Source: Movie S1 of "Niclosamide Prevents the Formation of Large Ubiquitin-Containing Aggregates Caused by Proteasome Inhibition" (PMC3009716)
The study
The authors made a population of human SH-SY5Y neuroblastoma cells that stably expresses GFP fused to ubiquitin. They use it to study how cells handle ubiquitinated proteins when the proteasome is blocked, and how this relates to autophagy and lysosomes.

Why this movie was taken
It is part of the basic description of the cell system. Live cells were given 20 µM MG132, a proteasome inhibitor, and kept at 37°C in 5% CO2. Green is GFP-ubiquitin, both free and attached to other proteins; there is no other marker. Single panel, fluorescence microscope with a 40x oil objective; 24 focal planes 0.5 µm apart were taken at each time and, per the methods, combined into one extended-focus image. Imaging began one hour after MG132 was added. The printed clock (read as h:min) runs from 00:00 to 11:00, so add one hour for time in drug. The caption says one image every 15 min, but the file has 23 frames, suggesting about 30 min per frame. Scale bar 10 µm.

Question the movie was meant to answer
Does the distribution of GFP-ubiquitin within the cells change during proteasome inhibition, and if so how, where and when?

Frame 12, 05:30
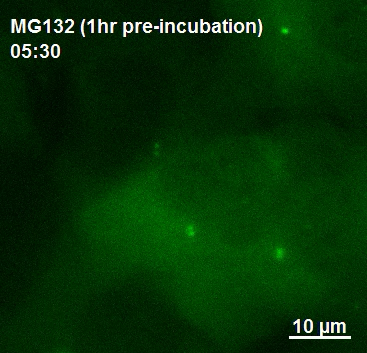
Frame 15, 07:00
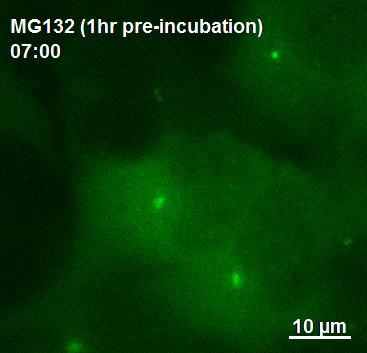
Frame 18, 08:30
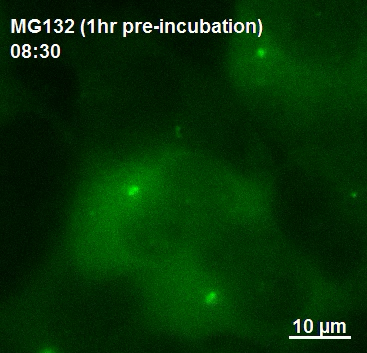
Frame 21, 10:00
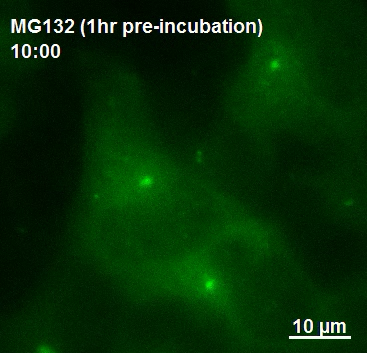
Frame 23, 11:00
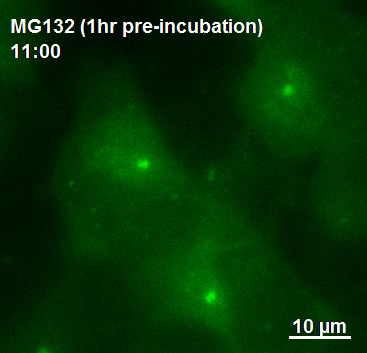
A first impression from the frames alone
The inclusion turns on its own axis in the same sense as it travels around the nucleus. Seen: from 05:30 the inclusion moves nearly halfway around the dim oval, from its lower left edge past its side to its top, staying at the margin. Its elongated, often two-lobed body also turns: the long axis is near vertical at 06:00, tilted around 07:00-08:30 and close to horizontal by 11:00, by eye roughly 80 degrees in the same sense. Inference: orbit and spin together suggest that nucleus, centrosome and inclusion turn as one coupled body. Sliding along a still nucleus, or the nucleus turning beneath a fixed inclusion, are less natural. The notes describe the orbit but put the changing outline down to rotation or focus. Known: nuclear rotation driven by dynein and the LINC complex occurs in other cultured cells. If confirmed, the inclusion would be a natural marker of nuclear-centrosomal coupling.

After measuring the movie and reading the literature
Protein clump turns together with the rotating nucleus
In one of two measurable drug-treated cells, the clump of ubiquitin-tagged protein beside the nucleus circles and turns clockwise while the nucleus itself turns by roughly 130-180 degrees in 5.5 hours, although the clump's own outline turns less than the nucleus does.

What cannot be tested comes first. This is one channel, one movie and no untreated control, so the driving force, any role of the drug and the identity of the centrosome in this cell are inferences. Nuclear rotation was not separated from turning of the whole cell. The pattern was found in one of the two cells that could be measured.

In the left cell the observation holds. From 05:30 to 11:00 the inclusion's long axis falls from 101 to 8 degrees, with one small reversal, by two methods. Its position swings about 162 degrees round the nuclear centre in the same clockwise sense. A two-dot fiducial keeps its orientation, so the optics are not responsible.

The nucleus is visible as a dim, indented body with speckles. Its outline axis turns by about 131 degrees. Registering the speckles gives 160 to 180 degrees in total. That joint path scores 9.1-9.4, against at most 6.5 in fifteen scrambled sets, and survives six random disturbances of the hand outline. Some individual steps are weak: one of eleven mirror-image tests beat the real match, and one two-frame match points the other way. Taken together, the inclusion sliding round a still nucleus is unlikely.

The stronger claim, that all parts turn as one body, is not supported. The inclusion's own axis turns about 50-70% as far as the nucleus, and its angle to the nucleus closes with time. Before the orbit it swung the opposite way. In the second cell the inclusion's axis swings almost 50 degrees and mostly returns, while that nucleus hardly turns. Spin is thus a poor marker of nuclear rotation; position facing the indentation is better. Much of the later spin may simply follow the nuclear margin.

Whole-cell turning or reshaping is about an even possibility as the driver. The bright cytoplasm moves round (partly circular as measured), the line joining the two inclusions turns 49 degrees, and the paper's outlines show the cell changing shape.

The paper uses the movie only to show growth of a juxtanuclear spot; no rotation was found in its text or in the figures opened. Its staining of other cells places such inclusions at the centrosome. The nearest opened work, in migrating neurons, links nuclear rotation and nucleus-centrosome coupling to Nesprin-2. What remains new is one aggresome followed through a nuclear turn, in one cell.

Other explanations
1. Inclusion sliding round a still nucleus: about 5%. Against: nuclear texture and shape turn. For: weak individual texture steps.
2. Nucleus turning beneath a fixed inclusion: under 5%. Against: the inclusion keeps its place facing the nuclear indentation while its azimuth changes by -162 deg.
3. Whole-cell turning or reshaping as the driver, rather than a nucleus rotating inside a still cell: about 50%, not separable. For: bright cytoplasm azimuth 225 to 81 deg (that sector was chosen around the inclusion, so partly circular), line joining the two inclusions turns -49 deg, Fig 1A outlines change shape. Against a rigid two-cell turn: the right nucleus hardly turns in frames 17-20.
4. Inclusion axis lying along the local nuclear margin, so that spin is geometry: about 50% as a contributor. Axis and margin tangent agree within about 13 deg from frame 17 on, but differ by 20-50 deg in frames 12-16.
5. Extended-focus or optical artefact: under 5%.
6. Remodelling by growth or merging of lobes: likely contributes to the mismatch, and to the opposite swing before frame 12.

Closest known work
Nearest opened: PMC11310688 (passages), cerebellar granule neurons: nuclear rotation was counted, and rotation and nucleus-centrosome coupling both fell without Nesprin-2. Same: nuclear rotation and coupling. Differs: migrating neurons, no inclusion, no proteasome inhibitor. Left as new: an aggresome followed through a nuclear turn, in one cell.
PMC3972233 (passages): glioma nucleus and centrosome move with "tight but flexible coupling"; its U87 movie notes no nuclear rotation.
PMC6237597 (passages): nuclear rotation in Caco-2.
PMC1090566 (passages): live aggresomes in COS-7 change shape with microtubules; no rotation in passages returned.
PMC9033585 (passages): aggresome assembly at the centrosome; no nuclear rotation in passages returned.
PMC7195445 (passages): nuclear polarity; nothing on rotation in live cells.
Not opened: PMC2819424 (Levy and Holzbaur 2008, dynein drives nuclear rotation in motile fibroblasts), not in the collection, known by title from a reference list.

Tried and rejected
Automatic peak finding failed because the caption and scale bar dominated; replaced by seeded fits. Third inclusion's axis (-113 net) rejected: length/width 1.04-1.23 with large jumps. First surrogate script returned nothing; rerun. Single texture steps were ambiguous, so a joint fit was used and then tested against 15 scrambled sets and 6 jittered outlines. Camera or optical rotation rejected. Rigid one-body rotation rejected by unequal angles and by the second cell.

